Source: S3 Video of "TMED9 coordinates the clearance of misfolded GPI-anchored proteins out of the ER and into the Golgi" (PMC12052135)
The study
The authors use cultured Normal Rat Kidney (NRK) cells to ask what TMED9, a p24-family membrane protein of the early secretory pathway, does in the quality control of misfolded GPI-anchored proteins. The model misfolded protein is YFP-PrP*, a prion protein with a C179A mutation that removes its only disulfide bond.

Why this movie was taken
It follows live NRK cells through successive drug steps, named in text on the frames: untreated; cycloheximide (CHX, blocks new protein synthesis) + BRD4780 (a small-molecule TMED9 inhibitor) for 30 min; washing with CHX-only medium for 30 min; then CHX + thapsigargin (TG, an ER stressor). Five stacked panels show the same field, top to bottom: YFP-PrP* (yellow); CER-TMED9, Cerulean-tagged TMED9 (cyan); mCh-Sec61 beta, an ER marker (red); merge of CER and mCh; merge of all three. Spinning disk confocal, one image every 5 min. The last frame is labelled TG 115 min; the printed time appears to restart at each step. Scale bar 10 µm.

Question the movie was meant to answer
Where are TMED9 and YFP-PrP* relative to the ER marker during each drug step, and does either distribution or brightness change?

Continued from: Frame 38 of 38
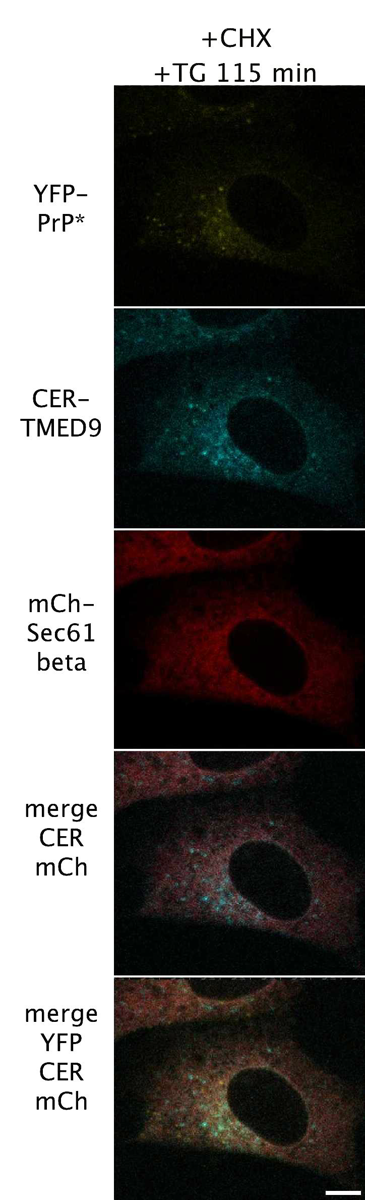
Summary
NRK cells hold misfolded PrP* in the ER while TMED9 cycles between the ER and a juxtanuclear, probably Golgi or ER-Golgi intermediate, compartment. In untreated cells PrP* mostly follows Sec61 beta, with a small excess over the TMED9 cluster. Within 10 min of BRD4780 plus cycloheximide, the clustered share of TMED9 rises from about a fifth to a third, and holds to 30 min, while the small juxtanuclear PrP* excess drains. Washout reverses the TMED9 shift by 5 to 15 min and overshoots, leaving under a tenth clustered. ER PrP* shows no evident loss, but cycloheximide itself holds PrP* on calnexin (PMC10499038).

Thapsigargin then mobilises PrP*: spots appear by 5 min, bright puncta by 10 min and clumps that peak at 20 to 30 min. ER PrP* halves in 20 to 25 min and is about 60% gone by 35 min and over three-quarters gone by 60 min. The clumps fade steadily from about 30 min to roughly an eighth of their peak at 115 min, probably by onward transport and lysosomal loss or quenching. PrP* barely dimmed within each earlier half-hour step, so bleaching should contribute little. TMED9 keeps a steady ER pool, is enriched in the PrP* clumps, and also forms scattered puncta with little PrP*. Sec61 beta retains its ER pattern.

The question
The movie answers this clearly for location relative to the ER, and partly for brightness and destination. TMED9 moves from shared ER and juxtanuclear pools (frame 1) to brighter juxtanuclear clumps under BRD4780 (frames 4 to 8), then back to the ER on washout (frames 10 to 15). Under thapsigargin its distribution hardly changes (frames 16 to 38). PrP* stays mainly with Sec61 beta until thapsigargin, then leaves the ER from frame 17 and dims from about frame 22. All three signals jump by a fifth to a third at the wash step (frame 9), so brightness there is best read relative to Sec61 beta. No marker identifies the compartments here, but a companion movie places both TMED9 and thapsigargin-released PrP* on a Golgi marker. This movie cannot show whether TMED9 is required for export; a companion knockdown movie, in which a TMED9-depleted cell kept PrP* in the ER under thapsigargin, does support that.

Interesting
1. TMED9 ends washout more ER-localised than in the untreated cell (about 7% clustered in frame 15, 22% in frame 1), and thapsigargin barely restores it. This could be rebound after inhibition, or reduced ER exit because cycloheximide removes new cargo. I am moderately sure of the difference, since the section differs, and unsure of the cause. Test: cycloheximide with vehicle and matched washout, imaged as z-stacks.

2. PrP* clumps form on TMED9-rich spots although Golgi-side TMED9 is depleted, and TMED9 stays there while PrP* rises and fades (frames 18 to 38). A small cycling pool of TMED9 may be enough for export, or other p24 proteins may share the load. I am fairly sure of the overlap, unsure what it means. Test: acute TMED9 inhibition or depletion during thapsigargin, with Sec31, ERGIC-53 and Golgi markers and faster imaging.

3. ER PrP* shows no evident loss over about an hour of cycloheximide, yet halves within 20 to 25 min of thapsigargin. Cycloheximide probably locks PrP* onto calnexin, and calcium loss probably unlocks it, so release from the chaperone may be the limiting step. I am fairly sure of the timing, tentative about the mechanism. Test: the same sequence without cycloheximide, with ER calcium imaging and calnexin-binding assays.

